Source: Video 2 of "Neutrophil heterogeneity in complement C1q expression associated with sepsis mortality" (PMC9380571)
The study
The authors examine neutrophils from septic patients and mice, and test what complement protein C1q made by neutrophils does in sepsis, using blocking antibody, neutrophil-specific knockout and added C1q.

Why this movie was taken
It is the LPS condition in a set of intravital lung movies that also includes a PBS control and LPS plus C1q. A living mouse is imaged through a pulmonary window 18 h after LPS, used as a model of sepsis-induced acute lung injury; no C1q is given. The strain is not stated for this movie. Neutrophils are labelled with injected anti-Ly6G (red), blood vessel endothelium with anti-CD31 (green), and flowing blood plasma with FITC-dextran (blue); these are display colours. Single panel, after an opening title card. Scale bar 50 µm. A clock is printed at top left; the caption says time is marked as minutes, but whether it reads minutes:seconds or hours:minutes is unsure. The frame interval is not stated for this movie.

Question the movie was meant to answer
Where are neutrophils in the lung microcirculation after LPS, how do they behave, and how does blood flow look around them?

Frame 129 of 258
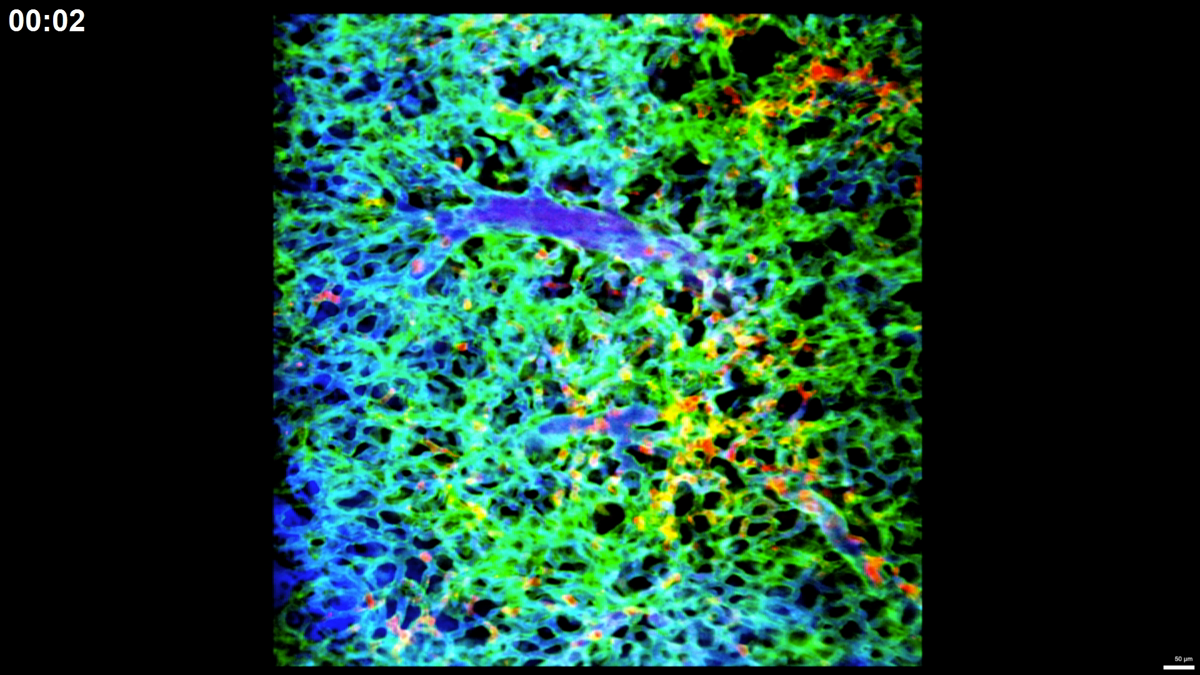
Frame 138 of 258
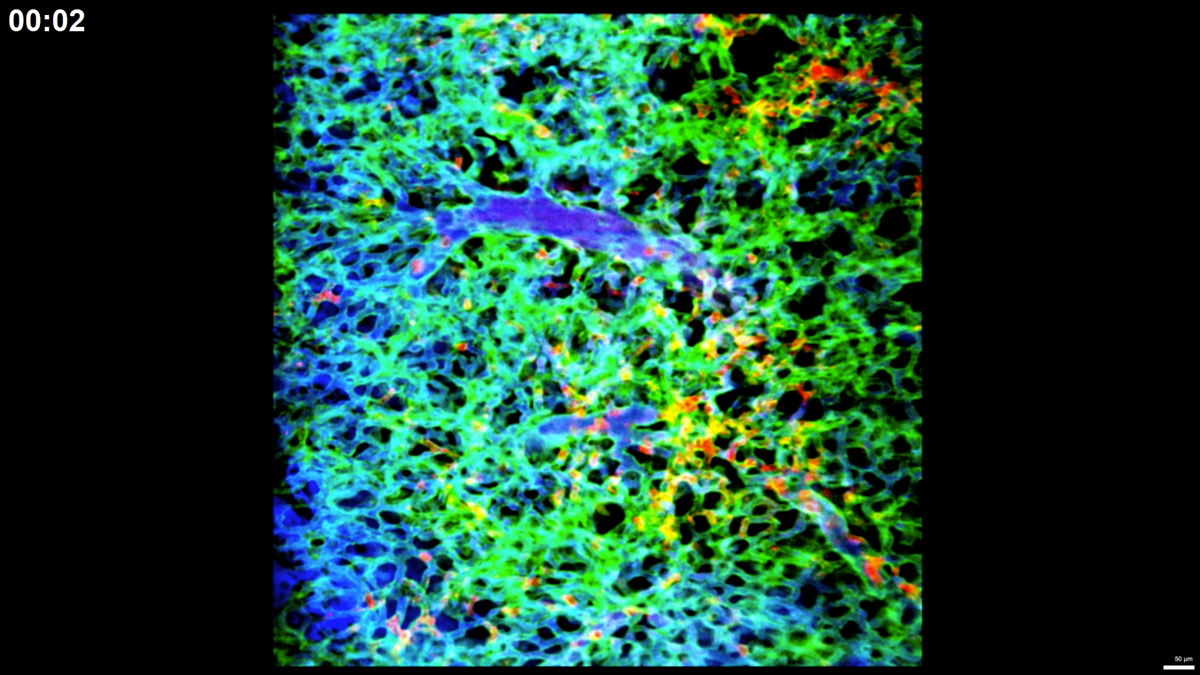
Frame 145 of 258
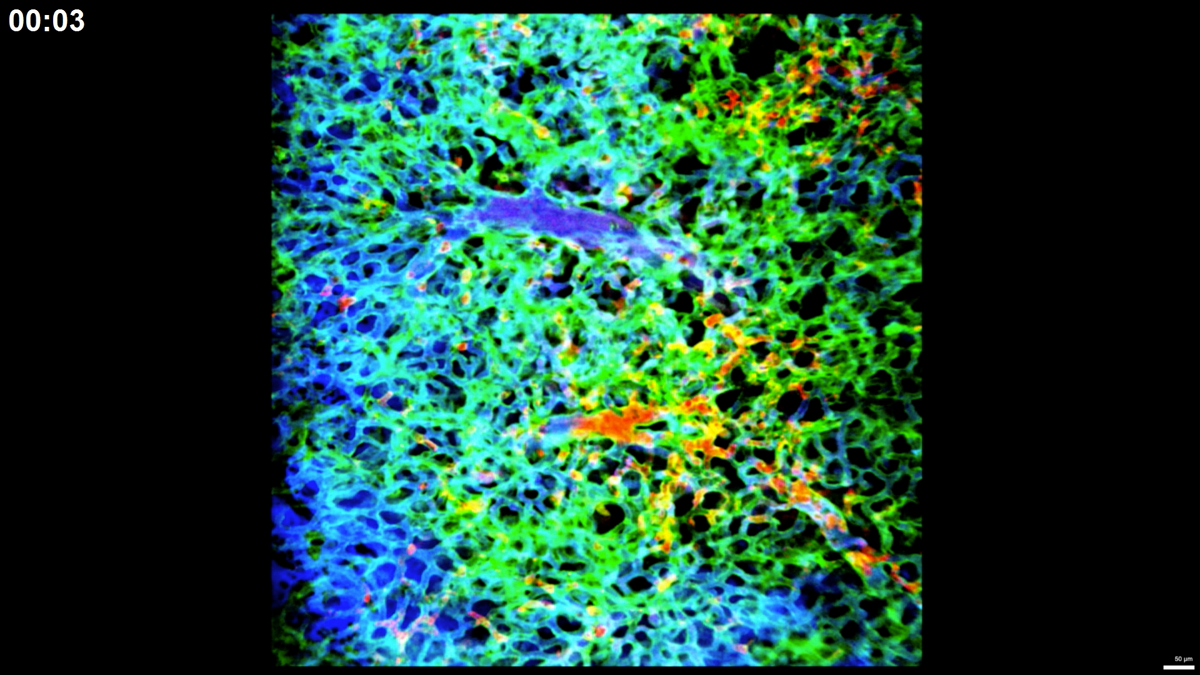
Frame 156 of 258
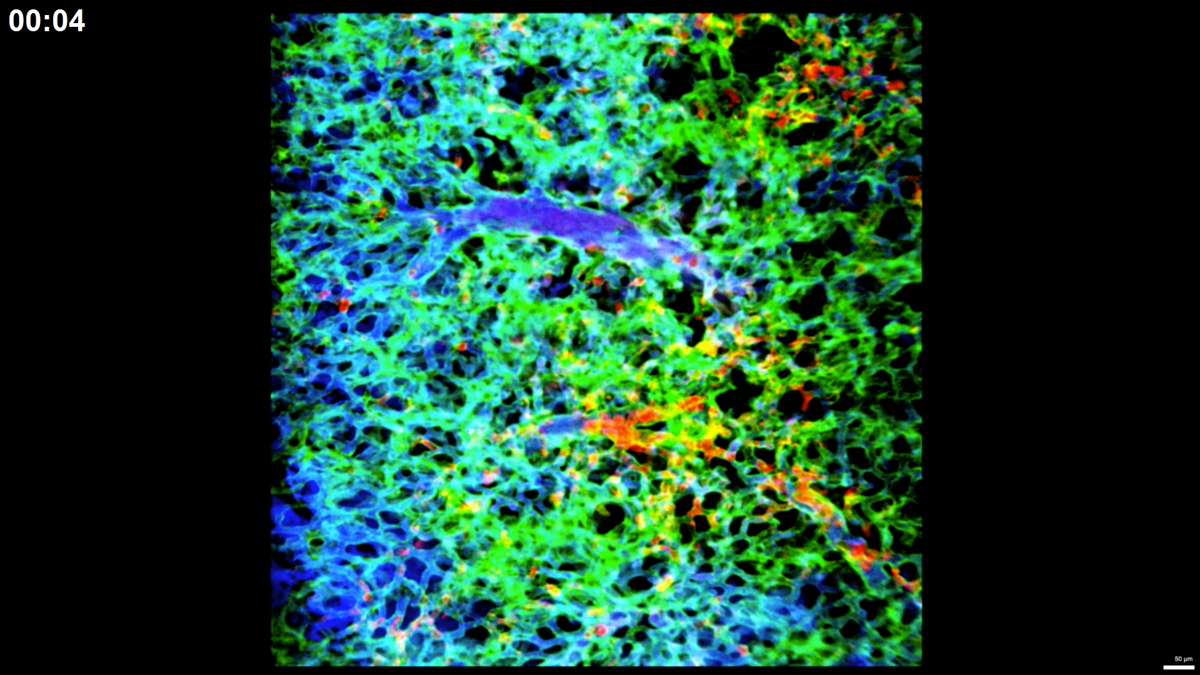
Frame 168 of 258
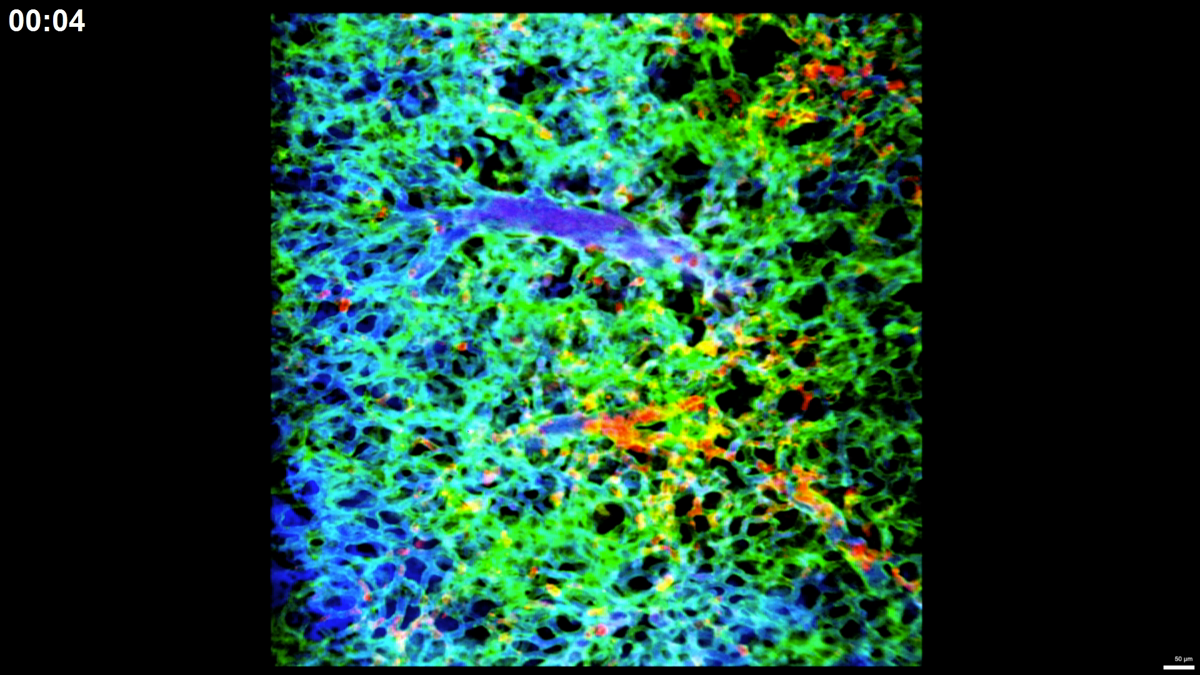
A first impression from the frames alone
A vessel about 40 µm wide goes from mostly plasma to packed with Ly6G-positive material in one clock step, then stays occupied. Seen: at 00:02 (frames 129-138) the lumen and fork are mostly dextran with a few neutrophils. At 00:03 (frame 145) a continuous Ly6G mass more than 100 µm long fills the fork end. It shortens by 00:04, and a core remains to the end. Established: single neutrophils can be trapped mechanically only in capillaries of about their own size, and crawling neutrophils move roughly a cell length per minute. Inference: an already formed aggregate lodged at the branch point, or many blood-borne cells jammed together within one step. Either is a collective event that single-cell stiffening does not explain. The background asks about neutrophil location and flow but does not describe abrupt aggregate arrival.

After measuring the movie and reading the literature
Neutrophil clump blocks a lung vessel suddenly
In one vessel of one LPS-treated mouse lung, a mass of neutrophil-marker signal fills a small fork within about a minute and then slowly shrinks towards the fork, in a recording the source paper itself shows as an example of neutrophil aggregates.

The deciding test cannot be run: there is no video-rate or z-stack data between 00:02 and 00:03, and nothing labels platelets, DNA or arteries. So the sudden filling is seen; its cause is not.

The observation holds in one vessel. For three time points the forked vessel holds dextran with a few neutrophils. At the next, the red-positive fraction of its distal trunk goes from 0.08 to 0.87 and dextran from 185 to 25, while proximal dextran hardly changes. The red run is about 145 µm, then falls unevenly to 73 µm, its upstream edge moving some 60 µm towards the fork. Area measures are not monotonic, so this may be rearrangement rather than loss. A different focal plane is unlikely: the CD31 outline stays, with correlation 0.94.

In the three independent LPS recordings I counted four intravascular masses. Two appeared within one clock step: this one and Video 3 example 1. One, the second vessel here, filled over several minutes, although with its largest rise at the same time point. One was already present (example 2). Only one of the four was seen moving as a body, in example 1. The single PBS field shows no large mass in 18 time points, and the single LPS+C1q field one tiny patch in 17, but both have few neutrophils.

I still prefer an aggregate or tight train arriving with the blood, at about 60%. Against it stand the gradual second vessel, neutrophils already beyond the fork, about one image a minute, and no lasting fall in downstream dextran: low before, dipping, then returning. Rapid piling of single cells behind an older plug remains at about 35%. A collective blockage is supported; an already formed aggregate is not proven. Flow direction and precapillary identity are inferred.

The paper already reports the finding. Its text describes neutrophil aggregates after LPS, and the Figure 4F legend marks newly entrapped aggregates obstructing the capillary. Video 3 is titled for aggregates, and its example 3 is this very recording, red patterns matching at r=0.98 before, at and after the event. Figure 4G counts cells, not such events. The nearest other paper I opened describes neutrophil-platelet aggregates that form in situ and occlude lung microvessels after smoke and influenza. The source's model paper could not be opened. What remains new is only measurement, in one field: filling within one step, irregular edge retreat, and a slower neighbour. I score it low as a real event already in the source paper.

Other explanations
1. Single circulating neutrophils piling up fast behind an earlier distal plug within the step, about 35%. For: the region to the right is already rich in red cells and poor in dextran; 1 of 4 masses filled gradually, with its largest step at the same time point. Against: no partial fill of the trunk at frames 129-138 (fraction 0.08); example 1 moves whole. The deciding test, video-rate imaging between 00:02 and 00:03, cannot be run.
2. Change of focal plane or another vessel, under 3%. Against: fork outline kept, CD31 correlation 0.94. The raw stacks are not available.
3. Display gain or spliced frames, under 2%. Against: field red rises about 9% while trunk red doubles. Video 3 shows the same time course, but being the same recording it is not independent.
4. Platelet-rich thrombus, NETs or antibody-induced clumping carrying Ly6G: untested as to composition. PBS and LPS+C1q fields show no large mass, but have few neutrophils, so antibody clumping is not excluded.

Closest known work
PMC9380571 (opened; source and nearest): shows this same recording as an aggregate example and the same class of event in Figure 4F. Left as new: only measurements of filling, edge retreat and the gradual second vessel.
PMC10906226 (opened): neutrophil-platelet aggregates occlude lung microvessels in smoke plus flu mice. Same: occlusion by aggregates. Different: insult, platelets labelled, and said to form in situ and grow, which favours my rival 1.
PMC7145899 (opened; review): says Park 2019 linked neutrophil retention in lung microvessels to increased dead space in septic lung injury.
PMC6437604 (Park 2019, the source's reference 28 by context) and PMC5256141 (arteriolar neutrophil-platelet microemboli in sickle cell disease): not in the open collection, not read, so no comparison made.

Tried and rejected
- First axis profile (y 480-494) and crops in checks missed or only partly held the vessel; not used for the measurements, apart from drift.
- First second-vessel path and its repeat missed the lumen and showed no filling; replaced in a check.
- First match of Video 3 example 3 failed on scaling; template matching worked.
- Lasting loss of downstream dextran after lodging: came out against; low before, dipped, returned.
- Steady shrinkage of the mass: not supported as monotonic.
- Focus change and gain change: rejected.
- Searches for Park 2019 did not return it.

